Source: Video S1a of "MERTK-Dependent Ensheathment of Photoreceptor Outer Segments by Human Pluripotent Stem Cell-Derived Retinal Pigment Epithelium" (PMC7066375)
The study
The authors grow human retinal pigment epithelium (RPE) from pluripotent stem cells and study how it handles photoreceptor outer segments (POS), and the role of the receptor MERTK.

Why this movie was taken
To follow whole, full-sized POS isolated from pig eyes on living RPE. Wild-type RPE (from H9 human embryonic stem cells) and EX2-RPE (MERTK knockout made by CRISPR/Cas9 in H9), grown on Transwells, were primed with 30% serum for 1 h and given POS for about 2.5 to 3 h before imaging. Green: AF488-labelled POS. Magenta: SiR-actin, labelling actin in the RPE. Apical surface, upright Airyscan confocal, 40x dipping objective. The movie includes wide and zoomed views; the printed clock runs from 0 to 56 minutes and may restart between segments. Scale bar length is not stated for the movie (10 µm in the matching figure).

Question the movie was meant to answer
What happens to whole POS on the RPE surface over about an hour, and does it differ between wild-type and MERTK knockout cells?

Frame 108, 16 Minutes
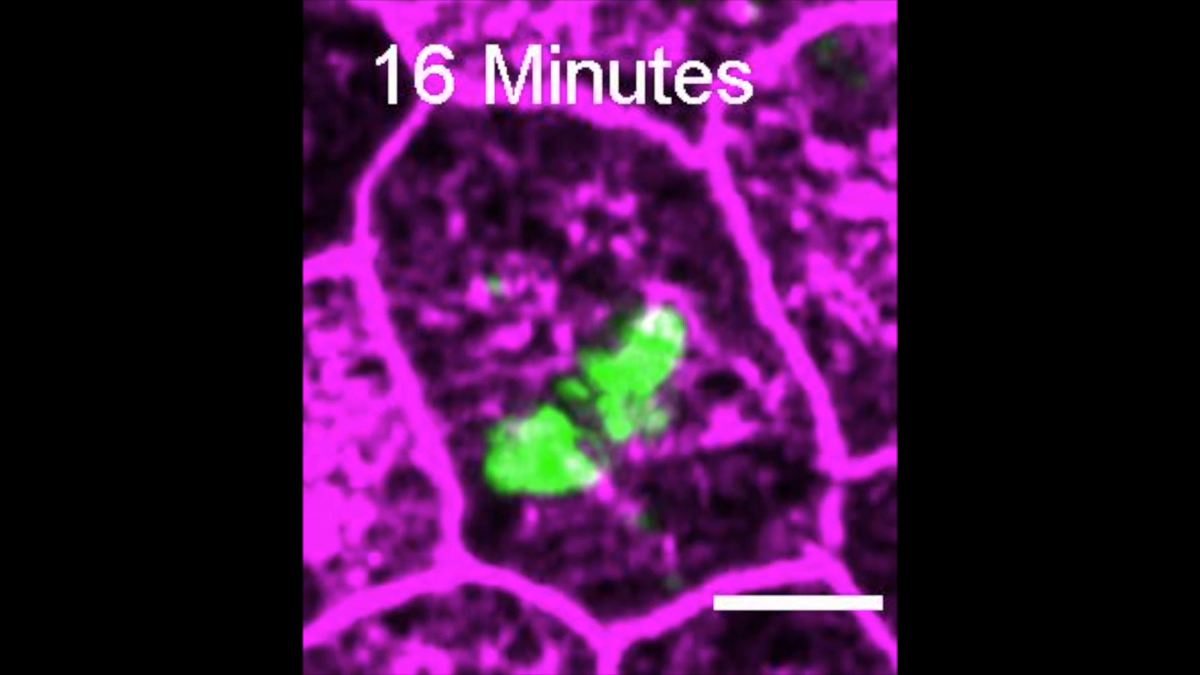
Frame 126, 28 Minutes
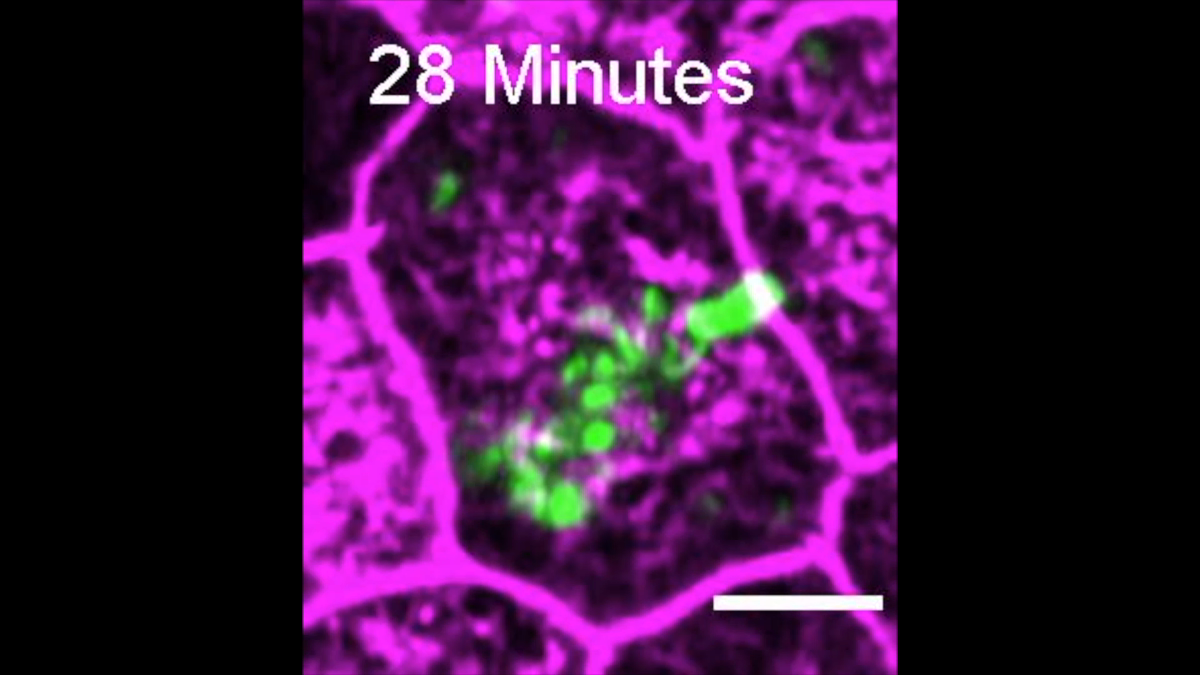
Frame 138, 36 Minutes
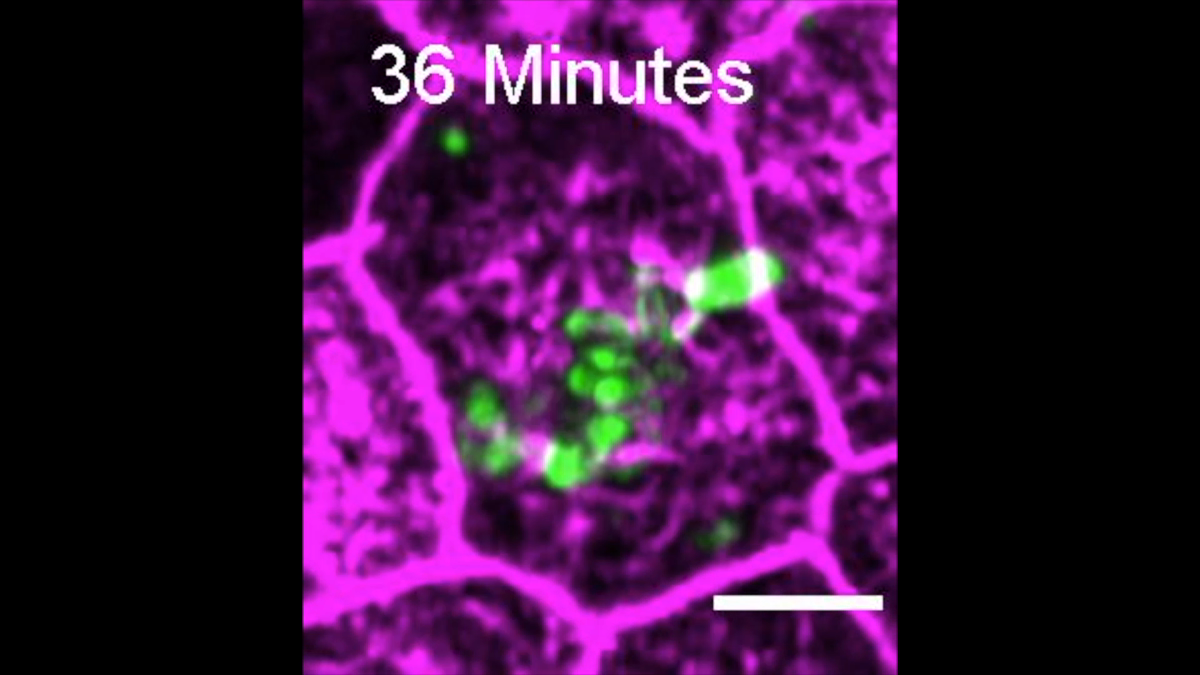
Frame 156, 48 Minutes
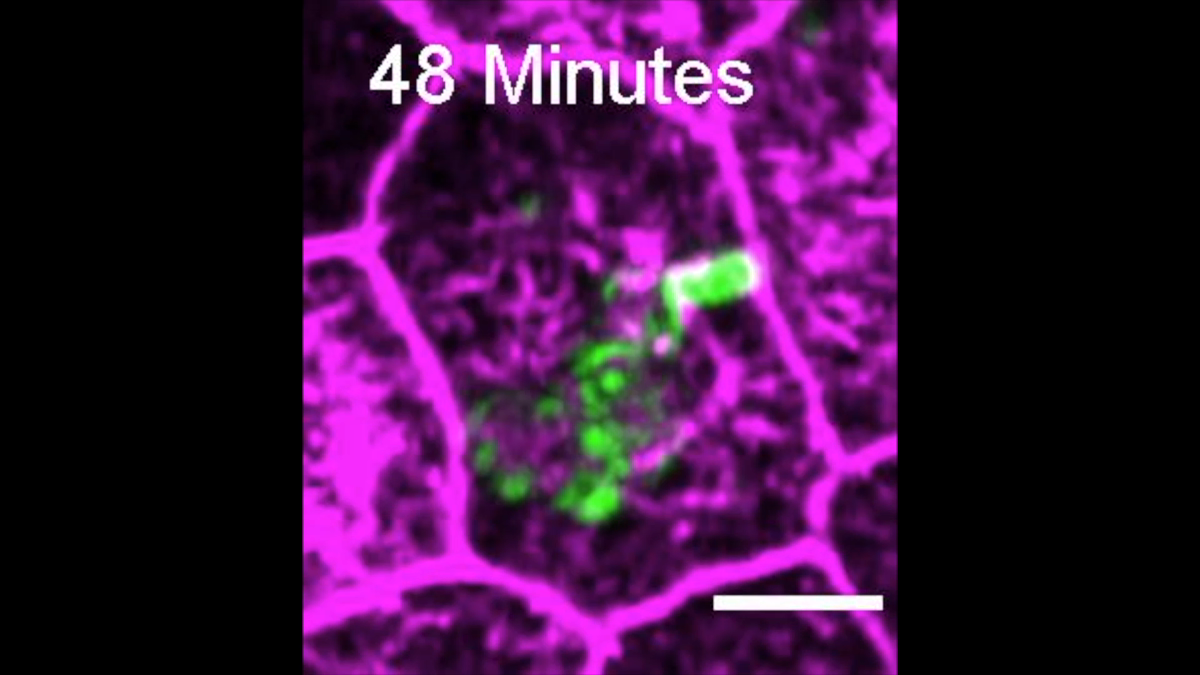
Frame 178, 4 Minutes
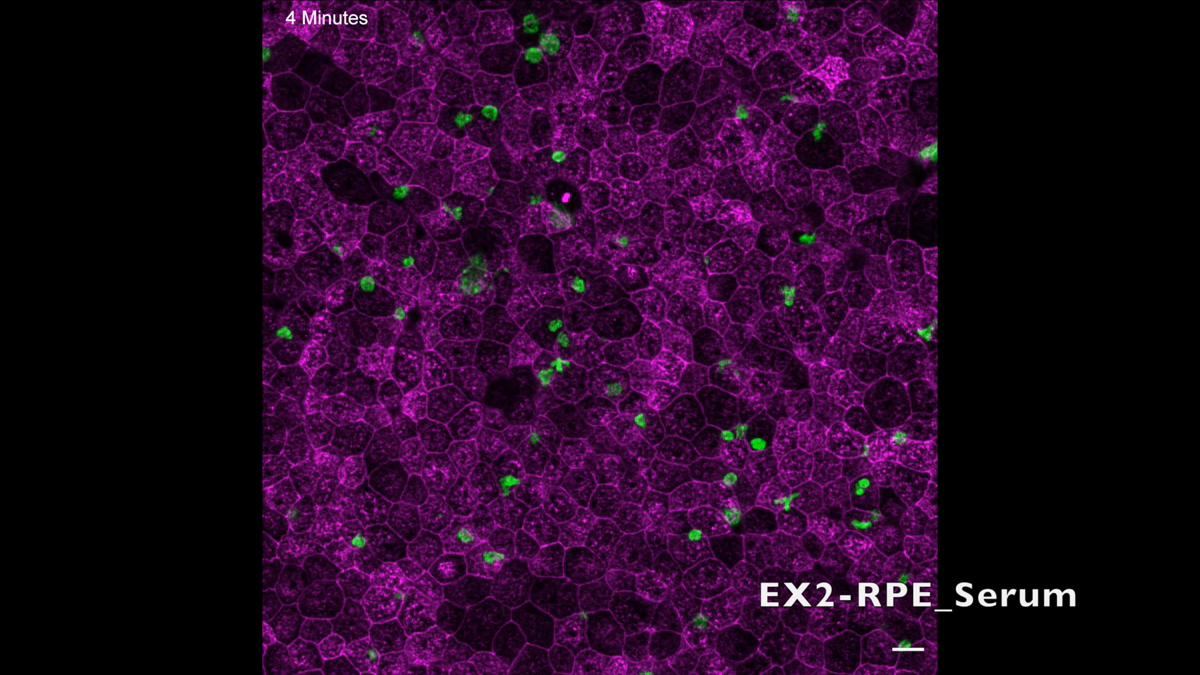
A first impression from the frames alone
POS material forms hollow loops and hooked strands, not only solid granules. Seen: at 36-40 min thin looping POS strands with darker centres extend from the rod's inner end and overlap actin. By 48 min a hooked strand remains there, and an arched or ring-like profile lies among the beads. Known: an outer segment is a stack of discs inside a plasma membrane. Inference: the cell may be peeling off the POS envelope or disc sheets as tubes and loops, a different mechanism from biting off compact blocks. Airyscan processing or overlapping small granules could imitate loops.

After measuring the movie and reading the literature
Outer segment frays into strands and loops
In one filmed normal pigment cell, one piece of photoreceptor being broken up on the cell surface shows thin strands and open loops as well as round beads; what these are made of, and whether the cell peels them off, could not be tested.

What cannot be tested comes first: the movie has one POS label, one close-up wild-type POS and one close-up knockout POS. It cannot separate the POS envelope from its discs, show RPE membrane, or establish that MERTK causes a difference in debris shape.

An isolated photoreceptor outer segment is a stack of membrane discs in a plasma membrane. The filmed wild-type cell breaks one up over 52 min. The first reader saw loops and hooked strands besides beads, and proposed that the cell peels off envelope or discs as tubes.

The shapes are there, in 1 of 1 wild-type close-up POS. After removing the magenta contribution from green, enclosed dark holes are found in 0 of 4 images at 0-12 min and 10 of 10 at 16-52 min, and in 0 of 5 knockout frames. Thin strands fan from the rod's inner end from 20 min, earlier than reported, and are 10-17 pixels wide against 40-48 for the rod. The reader's wording needs narrowing: holes lie beside the rod end in only 7 of the 10 images, and some are gaps between fragments. Actin overlap is mixed: higher on strands than between them at 6 of 8 times, but above random shifts at 2 of 8. Absolute sizes are uncertain two-fold, because the two scale bars disagree if both are 10 um.

The likeliest explanation is ordinary. The supplement's electron micrograph of isolated pig POS (Fig S2B) shows splayed, folded lamellae around clear vacuoles, and Fig 6K shows holes in a rhodopsin-rich POS. RPE sheets entering such a particle (Fig 6M) could fray its broken end into lamellae with open centres. This is inference; mixed strand angles count against discs still lying across the rod.

Peeling is not excluded but gained no support: a hook stays at the rim from 28 to 44 min, yet the rod shows no steady shortening. Airyscan processing or overlapping granules remain possible, since the bright, solid knockout POS is a weak control. Fragments moulded by RPE sheets also remain possible.

The other movies lack the magnification. The source paper reports the fragmentation and prints the 52 min frame (Fig 7A); passages read do not describe loops or strands. That is the nearest paper, and what is left as new is one morphological detail of one POS. Other papers opened concern RPE cups, pseudopods or ensheathment. Separate dyes, raw z-stacks and correlative electron microscopy on several POS would decide.

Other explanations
1. Active peeling of envelope or disc sheets as tubes (first reader), about 12%. For: a hook stays at the rim of the rod end for at least 16 min, 28-44 min. Against: fitted rod length is 90, 85, 71, 76, 74, 89, 86, 92 px at 20, 24, 28, 32, 36, 40, 44, 52 min, with no steady shortening (the hook inflates some values). Deciding test (separate envelope and disc labels) cannot be run.
2. Compact fragments moulded by RPE sheets or cups, the gaps being RPE, about 18%. For: SEM Fig 6M,N shows sheets between fragments. Against: mean actin is lower between strands than on them at 6 of 8 times, though a thin sheet could be missed.
3. Airyscan processing or overlapping granules imitating loops, about 12%. For: processed images, strands near the resolution limit, changing shape every 4 min. Against: holes in 10 of 10 images from 16 min, depth up to 0.99; 0 of 5 knockout frames. That control is weak: the knockout POS is bright and solid, so it does not test fine fragments near one another.
4. Damage to the POS independent of the RPE, about 3%. Against: the 1 knockout close-up POS stays whole for 56 min.

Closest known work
Nearest: PMC7066375 (source, opened): same POS and event, fragmentation by invading sheets, splayed isolated POS by TEM. Left as new: only that live debris of one POS includes strands and open loops.
PMC7724476 (opened, passages): repeats that apical processes fragment POS before uptake, SEM of ensheathment; no live strands in passages read.
PMC9485704 (opened, passages): actin pseudopods and cups wrap POS in porcine RPE; RPE side, not debris shape.
PMC13067945 (opened, passages): RPE pseudopods ingest outer segment tips in mouse, by electron microscopy; no POS strands in passages read.
PMC4150067 (not opened, abstract only): phagosomes hold stacked rhodopsin-rich discs.
Steinberg 1977 is known only as cited in the source.

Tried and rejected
Peeling by rod shortening: came out against, no steady trend. Discs simply lying across the rod: against, mixed angles. Strands tied to actin: mixed, 2 of 8 by correlation, 6 of 8 by mean. Holes fixed at the rod end: only 7 of 10 images. Loops in other wild-type POS: resolution too low. First strand widths (median 16-18 px) were biased by a 20 px cap. Total green rose from 3835 to 4465 and fell to 3538 (thousands, 4, 28 and 52 min); not interpreted, because the rod is saturated.

